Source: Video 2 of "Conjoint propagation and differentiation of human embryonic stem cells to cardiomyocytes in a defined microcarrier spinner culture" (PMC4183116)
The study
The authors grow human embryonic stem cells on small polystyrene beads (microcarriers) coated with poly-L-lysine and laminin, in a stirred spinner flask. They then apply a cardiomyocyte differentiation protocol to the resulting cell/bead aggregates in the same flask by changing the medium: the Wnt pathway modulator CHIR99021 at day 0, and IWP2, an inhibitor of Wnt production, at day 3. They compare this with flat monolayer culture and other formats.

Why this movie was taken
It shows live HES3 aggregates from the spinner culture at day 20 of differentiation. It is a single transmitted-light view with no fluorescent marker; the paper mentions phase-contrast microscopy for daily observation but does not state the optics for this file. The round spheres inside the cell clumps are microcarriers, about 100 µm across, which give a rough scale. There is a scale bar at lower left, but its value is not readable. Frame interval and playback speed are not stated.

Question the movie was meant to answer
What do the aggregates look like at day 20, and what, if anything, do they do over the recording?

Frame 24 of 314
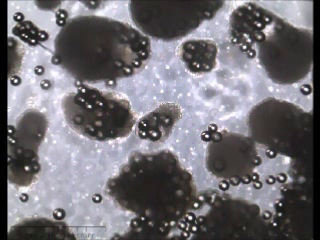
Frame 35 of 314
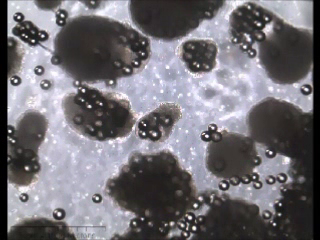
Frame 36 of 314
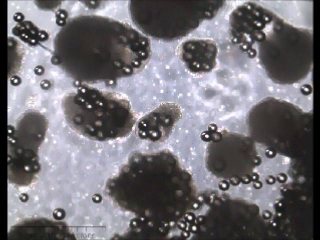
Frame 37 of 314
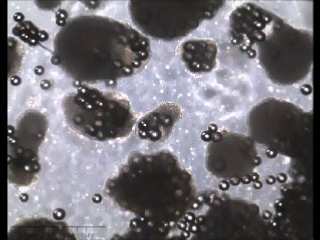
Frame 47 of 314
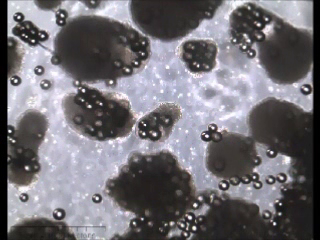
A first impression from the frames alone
The oval's first three intervals are close to 3, 2 and 1 times the studded tissue's period, and its beats fall in a narrow part of that cycle. From the notes: the oval starts near 16, 150, 237, 277 and 305, giving intervals of 134, 87, 40 and 28 frames. The studded pair is pulled in about every 44 frames. The first three intervals are near 3x, 2x and 1x that period, and the first four oval starts precede studded pulls (29, 160, 244, 291) by 13, 10, 7 and 14 frames. Established knowledge: a regular pacemaker whose impulses are intermittently blocked (exit or conduction block) makes the driven tissue beat at multiples of the pacemaker period; weakly coupled oscillators can also prefer one phase. Inference: the oval may hold a hidden regular pacemaker whose block is lifting (3:1, 2:1, 1:1), so the shortening pauses need not mean a faster pacemaker. A shared phase with tissue well over 1 mm away, with no visible link, would need another explanation (common medium or substrate movement, or chance). The last interval of 28 does not fit, the comparison is post hoc and there are only five beats, so chance is a serious alternative.

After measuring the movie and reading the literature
Irregular heart-tissue clump only briefly matches distant rhythm
In one clump of lab-grown human heart tissue that beat five times with shortening pauses, four of the five beats lined up with a steady clump elsewhere in the dish, but the fifth did not, nothing moved at the three skipped beats, and the match is about what chance would give once all comparisons are counted.

What cannot be tested comes first: no voltage or calcium was recorded, so a hidden pacemaker can be neither shown nor excluded. This concerns one clump, one movie and five beats.

The large oval starts to beat at frames 18, 150, 238, 277 and 305, with errors of two to four frames because only about 125 of 314 file frames are new pictures. A bead-rich mass elsewhere beats every 43.7 frames, as do the bottom-right and right-hand tissue roughly.

The first reader's arithmetic holds for three of four pauses: 3.02, 2.01 and 0.89 periods. Four of five beats fall at phase 0.80-0.90 of the mass cycle. Ratio and phase are largely one fact, since events whole periods apart share a phase. The fourth pause, 0.64, and the fifth beat, phase 0.44, break it. Against the mass alone, a match of any four beats is uncommon (p = 0.008-0.014). Counting all seven rhythms and the freedom to drop one beat, p is 0.06-0.08. With all five beats it is 0.07-0.10 for the mass and 0.29-0.48 over rhythms. No period of 25-60 frames fits all four pauses.

Block lifting 3:1, 2:1, 1:1 should end in steady 1:1 beating; a 28-frame pause instead looks like continued acceleration. At none of the three missed cycles did the oval move by more than about 4% of a beat. This does not exclude an impulse trapped in few cells. Direct coupling to the mass is weakly supported: the gap is about 0.7 mm, scaled by Figure 1, whose spinner panel is this very field turned round, and the clumps between keep rhythms of 38.5 and 59 frames.

Elsewhere in the field two distant clumps hold periods of 34.8 and 35.0 with a steady lag over nine beats, so alignment at a distance occurs here, by chance or through something shared. Other slow clumps are not at multiples of 44.

One nearer relation went against independence: the top aggregate, which abuts the oval, contracts within 20 frames of three of the four oval beats that can be judged (p = 0.013). Delays of 9, 3 and 19 frames and the post hoc choice leave coupling open.

The paper uses this movie to show 73.6% beating aggregates and plots no rhythms. Irregular intervals in such clusters are known. The likeliest account is irregular firing with a chance alignment.

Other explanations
1. Interaction with the top aggregate abutting the oval's bead-rich end (about 18%; raised on review). For: 3 of the 4 oval beats that leave enough recording afterwards are followed within 20 frames by a top contraction (27, 153, 257); circular-shift p = 0.013, or 0.009 for the largest lag. Against: the comparison is post hoc, three events, delays of 9, 3 and 19 frames are unequal, beat 4 (277) is not followed, and passive pulling is not excluded. It would link two clumps but does not by itself explain the oval's intervals.
2. Hidden regular pacemaker with block lifting 3:1, 2:1, 1:1 (about 7%). For: ratios 3.02, 2.01, 0.89. Against: the fourth, 0.64, cannot come from a fixed clock; nor does it explain matching another clump's phase. Missing motion (0 of 3) is weak evidence, as a blocked impulse in few cells may move nothing.
3. Coupling to the 44-frame tissue (about 6%). For: 4 of 5 beats at phase 0.80-0.90; p = 0.008-0.014 for that clock alone. Against: edges about 0.7 mm apart; clumps between keep 38.5 and 59 frame rhythms, so no electrical chain; beat 5 escapes.
4. Camera, codec or stage artefact (about 1%). The oval's ends first move in opposite directions while the background shifts about 0.1 px.

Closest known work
Nearest: PMC8178324 (passages read): interbeat intervals and their variability in hES cardiomyocyte clusters measured from video. Same: kind of tissue, measurement and irregularity. Differs: I saw no integer-multiple pauses or phase relation to another clump. What is left as new here is one five-beat sequence, not a phenomenon.
PMC6773847 (passages read): beat-rate variability of hESC/hiPSC cardiomyocytes on electrode arrays; no hidden-clock analysis seen.
PMC8313529 (passages read): paired cardiac spheroids beat independently without compression and synchronise under it; closest to rival 1, but no compression is applied or measured here.
PMC5797104 (passages read): theory of mechanically driven cardiomyocytes, with bursting between free and entrained beating.
Block-related searches gave clinical and sinoatrial papers, seen as abstracts only; intermittent block itself is textbook knowledge.

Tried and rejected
Any single period for all four intervals (none fits). Motion at missed cycles (0 of 3; sham motion of 5-10% of a beat stands out at the ends; beat-shape projection). Locking to other rhythms (only tissue sharing the 44-frame rhythm matches). Threshold onsets for the gradually moving mass failed; half-rise was used and repeated for the oval. My first p of 0.0135 was too generous because the dropped beat was chosen after looking; corrected to 0.06-0.08 over clocks. The monolayer movie is not comparable.

